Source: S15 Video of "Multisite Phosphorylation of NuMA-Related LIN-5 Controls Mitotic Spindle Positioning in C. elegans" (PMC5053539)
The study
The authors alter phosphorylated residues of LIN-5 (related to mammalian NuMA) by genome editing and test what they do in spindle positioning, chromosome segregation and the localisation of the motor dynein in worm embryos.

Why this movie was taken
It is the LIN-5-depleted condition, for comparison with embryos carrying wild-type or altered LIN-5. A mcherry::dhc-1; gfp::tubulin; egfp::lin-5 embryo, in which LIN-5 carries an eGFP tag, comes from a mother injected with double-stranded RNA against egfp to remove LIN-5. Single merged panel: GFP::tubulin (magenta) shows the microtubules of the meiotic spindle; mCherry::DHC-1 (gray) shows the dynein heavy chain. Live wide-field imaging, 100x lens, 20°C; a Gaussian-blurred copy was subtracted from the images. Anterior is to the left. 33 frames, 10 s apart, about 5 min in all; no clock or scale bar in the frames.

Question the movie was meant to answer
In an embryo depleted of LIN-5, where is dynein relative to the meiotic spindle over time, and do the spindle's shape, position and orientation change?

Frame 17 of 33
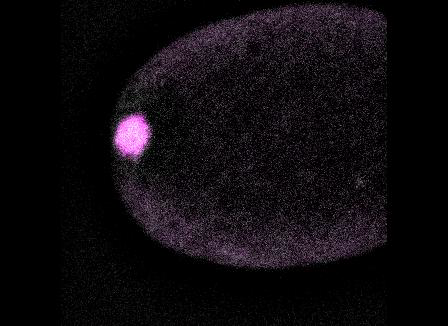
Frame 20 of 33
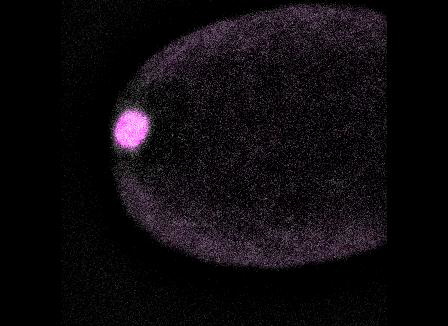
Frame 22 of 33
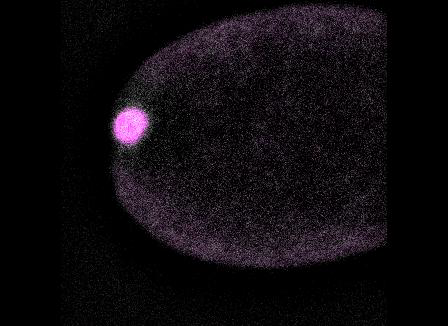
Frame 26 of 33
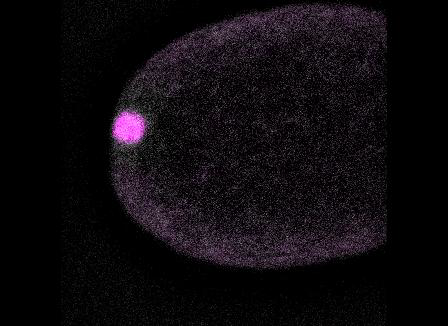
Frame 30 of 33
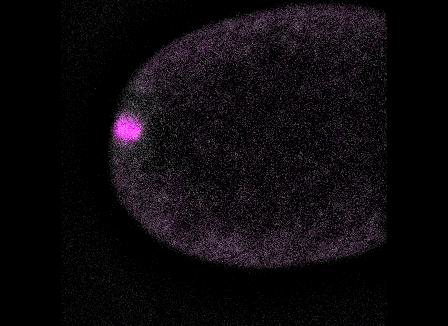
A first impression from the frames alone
Dynein is unloaded from the whole spindle before most microtubules are lost, without passing through the poles. Seen: DHC-1 fills the spindle, peaks near frame 16, is down to little more than half its peak by frame 22 while tubulin has barely dimmed, and reaches the cytoplasmic level by about frames 28-29 while a clear tubulin body remains. Cytoplasmic DHC-1 changes little, so bleaching is not the main cause. Known: with LIN-5 present, dynein gathers at the poles as the spindle shortens. Inference: there may be two separable steps, a LIN-5-independent release of body dynein (from kinetochores or the microtubule lattice) that still runs on time, and a LIN-5-dependent recapture at the poles that fails. The release would then be timed by the cell cycle and not be a consequence of polar recruitment.

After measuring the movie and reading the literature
Dynein leaves LIN-5-depleted meiotic spindle before tubulin
In one worm egg depleted of the protein LIN-5, the motor dynein faded from the meiotic spindle about half a minute ahead of the tubulin and never formed the two bright polar caps of a normal egg; the authors already describe this as a gradual loss without polar accumulation.

What could not be tested comes first. No chromosome marker dates anaphase, nothing blocks it, and no condition removes kinetochore dynein. The proposed two steps, timed release and LIN-5-dependent recapture, therefore have no direct test here, and the one indirect test went against them.

What is seen: in the one LIN-5-depleted embryo with unprocessed channels, dynein falls faster than tubulin. The supplied merge exaggerates this because its tubulin is saturated. In the raw channels both signals peak near the same time over the whole spindle, then dynein reaches half its maximum about 30 s before tubulin. The lead survives three background choices and corrections for bleaching and bleed-through, wherever it could be computed. But dynein is still 70-90% of its peak at frame 22 and about a third at frame 28, so the first reader's 'little more than half' and 'cytoplasmic level' are too strong. Part of tubulin's apparent steadiness is compaction of a shrinking spindle.

No pair of polar caps forms in this embryo or in T168A,T181A (2 of 2 assessable loss-of-function movies), whereas the wild-type movie shows them. T168D,T181D stops too early. Whether dynein leads tubulin in the other embryos is not testable from the clipped merges opened.

Two of my own readings failed on re-measurement. Dynein does not convincingly empty from the centre first: 1 of 16 frames is significant and T168A,T181A shows no such pattern. Nor does the centre clear at one common stage: it has lost 20% at 0.97 of maximum spindle area here, 0.80 in wild type and 0.74 in T168A,T181A. The wild-type centre partly recovers, and in T168A,T181A dynein falls nearly in proportion to spindle area. This favours dynein following loss of its binding sites when polar retention fails, though area is a crude clock.

The paper states the main result: 'gradual loss ... from the anaphase spindle, rather than accumulation of dynein at the poles', with focused dynein in 0/10 depleted and 10/11 wild-type embryos and bright tubulin beside dim dynein in Fig 7B. S8 Fig supports efficient LIN-5 knockdown; S9 Fig concerns cortical dynein in one-cell embryos. Other work describes a kinetochore dynein population that remains after lin-5(RNAi) and one that needs ZWL-1, so part of the early pool may be kinetochore-bound; this is inference.

What remains new is one number, a lead of about 30 s in one embryo. Comparing S10/S11 and S16/S17 raw channels would show whether it is general.

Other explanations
1. Display clipping or background subtraction. Exaggerated the effect, but the lead survives in unprocessed files for every setting where it could be computed. About 3% as whole cause.
2. Bleaching. Cytoplasmic DHC-1 drops only about 7% (184 to 171); correction shortens the lead by at most 0.6 frame. About 3%.
3. Focus or tilt. Tubulin texture stays sharp in frames 20-26 and defocus would dim both channels, but a spindle tilting toward the optical axis could hide caps. One plane cannot exclude it in this embryo; 0/10 in the paper makes it unlikely in general. About 8%.
4. Dynein follows loss of a subset of binding sites (kinetochores, or non-central microtubules) while a central tubulin body stays. Compatible, and favoured by the proportional loss in S18. About 50%, overlapping with the best explanation.
5. Separate LIN-5-independent, cell-cycle-timed release (the reader's model). Not excluded, because area is a poor clock, but the stage comparison went against it. About 15%.
6. Residual polar capture from incomplete RNAi. For: slight one-sided enrichment. Against: S8 Fig shows LIN-5 staining nearly gone in homozygous egfp::lin-5 embryos after egfp RNAi, though in mitotic, not meiotic, embryos. About 10%.
7. GFP bleed into DHC-1. At most 0.13 of tubulin by the last frame; it would lengthen the lead.

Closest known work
Nearest: PMC5053539 (opened), the source: same loss without polar accumulation. Left as new: only the size of the lead, about 30 s in one embryo.
PMC8963883 (opened): C. elegans oocyte dynein is weak on the spindle, strong at poles in early anaphase, lower by late anaphase, with a kinetochore population; after lin-5(RNAi), degrading dynein removed a remaining kinetochore population, so some dynein stays without LIN-5. Differs: the passages read give no time course of dynein loss without LIN-5.
PMC10329006 (passages opened): oocyte kinetochore DHC-1 undetectable after ZWL-1 or NUD-2 depletion; a candidate source of the early pool; LIN-5 loss not tested in the passages read.
PMC9273622 (passages opened): spindle-region accumulation of dynein and regulators in mitosis; not meiosis.
van der Voet 2009, Ellefson and McNally 2009/2011 and Crowder 2015, cited in PMC8963883, did not come up in search and were not read.

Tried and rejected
Tubulin from the merge: clipped. Single inward ring as background: gave false negative DHC-1 excess near the embryo edge. Brightened S14 sheet: display clipped, not used. Dynein emptying from the centre outward: withdrawn, 1 of 16 frames significant and not seen in S18. Centre clearing at the same spindle stage with and without LIN-5: withdrawn, 0.97 against 0.80 and 0.74 of maximum area. Weak bipolar caps: only one-sided enrichment found. S21 as a full repeat: too short. Five movie slots were used, so unprocessed wild-type and mutant channels (S10, S11, S16, S17) could not be opened; these are the missing test for the lead.

